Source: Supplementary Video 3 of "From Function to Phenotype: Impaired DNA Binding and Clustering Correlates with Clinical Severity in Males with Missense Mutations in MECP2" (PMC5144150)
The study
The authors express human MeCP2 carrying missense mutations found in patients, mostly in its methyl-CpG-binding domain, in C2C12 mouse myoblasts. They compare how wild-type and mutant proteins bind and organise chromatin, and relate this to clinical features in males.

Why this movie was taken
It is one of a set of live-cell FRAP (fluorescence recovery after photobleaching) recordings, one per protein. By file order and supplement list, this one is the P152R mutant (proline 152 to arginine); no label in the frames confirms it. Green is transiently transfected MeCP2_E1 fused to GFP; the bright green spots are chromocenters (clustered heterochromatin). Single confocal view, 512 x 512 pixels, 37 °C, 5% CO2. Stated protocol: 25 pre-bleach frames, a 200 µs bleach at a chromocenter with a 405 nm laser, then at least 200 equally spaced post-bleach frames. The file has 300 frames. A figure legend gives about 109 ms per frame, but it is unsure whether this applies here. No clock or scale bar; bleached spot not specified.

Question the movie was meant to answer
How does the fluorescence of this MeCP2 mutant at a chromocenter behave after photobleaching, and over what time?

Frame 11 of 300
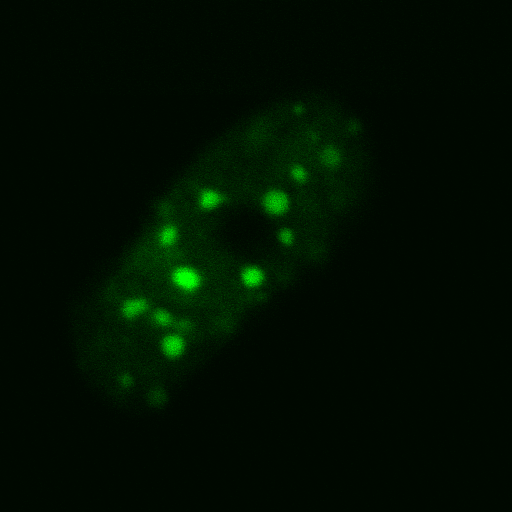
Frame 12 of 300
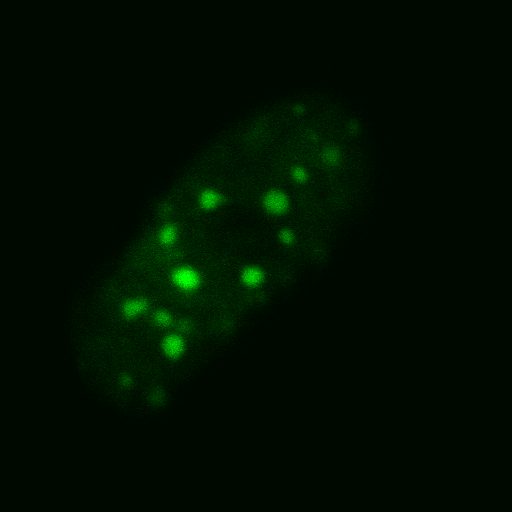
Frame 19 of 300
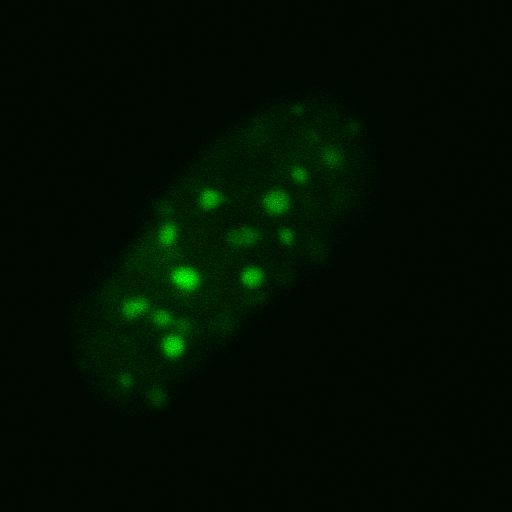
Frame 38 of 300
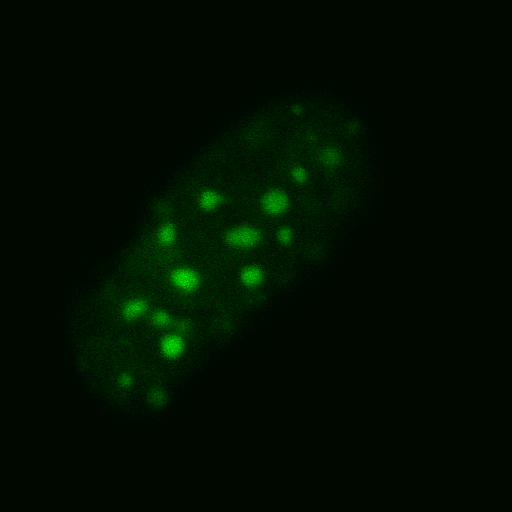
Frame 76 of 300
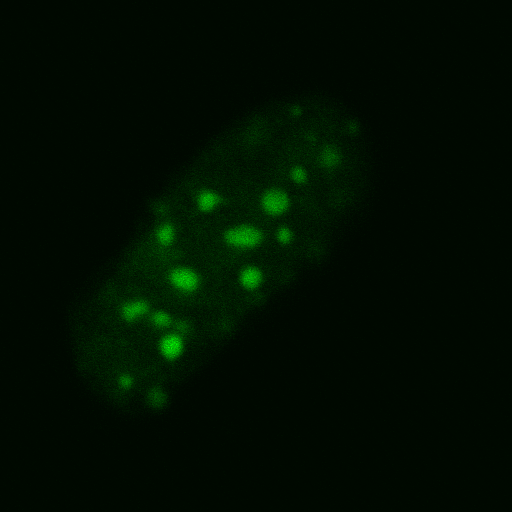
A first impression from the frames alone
The irradiated heterochromatin body keeps expanding after MeCP2 has already exchanged. Seen: the bleached chromocenter returns in its old place but wider and thicker. Per the notes, its area is about a quarter larger by frame 38, a third larger by 76 and half as large again by 300, against about 5 to 15% for most neighbours. Its summed signal came close to its unbleached neighbours' while its peak brightness stayed low, as expected if similar amounts of MeCP2 sit on looser chromatin. Growth continues long after recovery flattens, so slow exchange alone does not explain it. Inference: a 405 nm pulse may trigger local decompaction, through DNA damage, heating or photochemistry of bound GFP. If so, FRAP perturbs the structure it measures, and peak-based recovery would wrongly suggest an immobile fraction. Caveat: the apparent edge depends on threshold, contrast and focus.

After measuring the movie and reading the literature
Laser-bleached heterochromatin body swells and stays swollen
In this one nucleus, the clump of packed DNA hit by the 405 nm bleaching pulse comes back about one and a half times larger in area than before, more than any of the other clumps measured, probably because the pulse loosens it.

The test that would settle the cause, a separate DNA marker in z-stacks with sham and 488 nm bleaches, cannot be run on these files. What follows is one bleached body in one cell, with five other movies for comparison.

Mouse pericentromeric repeats cluster into chromocenters, and this movie bleaches one with 405 nm light to watch mutant MeCP2-GFP return. The first reader said the body comes back bigger. It does. Its final area is 1.49 by profile fit, 1.61 by edge outline and 1.51 by second moment. It exceeds 11 of 11 unsaturated unbleached chromocenters, whose range is 0.91-1.30. Both axes lengthen by about a fifth.

"Keeps expanding" needs trimming. Most of the growth is done by frames 61-75; the fit is then flat to about frame 170, and part of the later rise is shared by the field. The earliest second moment is below 1.

Optics do not easily fake the end state. Dimming alone gives 1.00. A 5 px blur gives 1.13 and a softer edge, whereas the real edge sharpened slightly. Rim-first filling widens a profile, and a rim is seen early in slow-recovering proteins, so the first step is insecure; but a rim should fade while this body grows. Magnification fits. A different z-section of the body remains possible.

Among the other five movies, three show enlargement: wild type 2.05, P152H 1.40 and P152A 1.11. P152A is weak and shrinking, and clean controls are scarce in wild type (1) and P152H (2). T158M is suggestive; R111G does not show it. No gradient with distance from the bleach was found among neighbours.

The paper's FRAP passages, Fig. 4 and the supplement report recovery, not area; Figs 2 and 3 show no bleached cells.

The effect is in print. Chagin et al. 2019 (PMC6949026) irradiated chromocenters at 405 nm in C2C12 cells with MeCP2-GFP and found 1.4-fold area at 60 s and 1.6-fold at 120 s, with no significant change at 488 nm. At about 1 s per frame, inferred from Fig. 4, the sizes here agree within their spread. Local decompaction by the bleach is therefore my explanation, about 0.75; DNA damage as its trigger is borrowed from that paper.

What is left is a caution. At frames 61-75 mean brightness is 0.69 of controls while summed signal is 0.93. A brightness-based curve could call the difference immobile protein. Whether the published mobile fractions carry this bias is untested.

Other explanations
Rim-first (incomplete) recovery flattening the profile: a core dip of 20% gives area 1.15 and of 40% gives 1.32, with exponents 1.81 and 2.21. A rim is visible early in WT, P152H and P152A. It may account for the early step of about 20% here, for the fall in P152A, and for part of the WT and P152H fits (exponent at or near its bound of 3). It should fade with time, but this body grows. About 0.07 as the whole cause here.
Focus or z shift: left-side bodies brightened 1.2-1.4x and right-side ones dimmed at the bleach, so something changed across the field. Most well-fitted control areas stayed within about 5% just afterwards, and blur alone cannot give the result. A z-section through a different part of this one body cannot be excluded without a stack. About 0.12.
Threshold, contrast or saturation: no saturated pixel before bleach; three measures agree; dimming gives 1.00. About 0.02 here. In WT and P152H saturation does affect controls.
Chance growth or whole-field spreading: controls grow too (median 1.06, up to 1.30), but less. About 0.04.
Heating or photochemistry instead of DNA damage: cannot be separated; a version of decompaction, not counted above.

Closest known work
Nearest: PMC6949026 (opened), Chagin et al. 2019. Same: C2C12 cells, MeCP2-GFP, 405 nm, chromocenter area 1.4x at 60 s and 1.6x at 120 s (19-22 cells per condition), lasting about 2 h, no significant change with 488 nm, tied to PCNA-linked repair synthesis. Differs: deliberate microirradiation (1 mJ), not FRAP, no Rett mutants in the passages read. Left as new: only that a FRAP bleach in this Rett-mutant data set shows it.
PMC9201110 (opened): UVC on NIH/3T3 chromocenters, 6-fold area in 30 min, DDB2-dependent; other wavelength and reporter. Its primary study PMC8065061 was seen as abstract only.
PMC9458887 (opened): cites PARP- and KAP1-dependent decondensation; no bleach-induced swelling in the passages read.
PMC7163299 (opened): half-chromocenter FRAP and forced decompaction; no bleach-induced swelling in the passages read.
PMC6690239 (abstract only): visible confocal lasers damage DNA. PMC4722458 could not be opened.

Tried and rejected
Dimming, Gaussian defocus and hollow-core recovery as sole causes. Unbleached growth against distance from the bleach: no relation in P152R (Spearman -0.22, p 0.48), P152A, P152H, T158M or R111G; so no dose gradient was found, which does not help the laser explanation. Profile fits in T158M and R111G were unstable. P152H control sizes just after bleach are saturation artefacts. No repeated frames. Dropped from my first draft: that the summed signal equals neighbours with none missing; against all unsaturated controls it is 0.93, falling to 0.86.

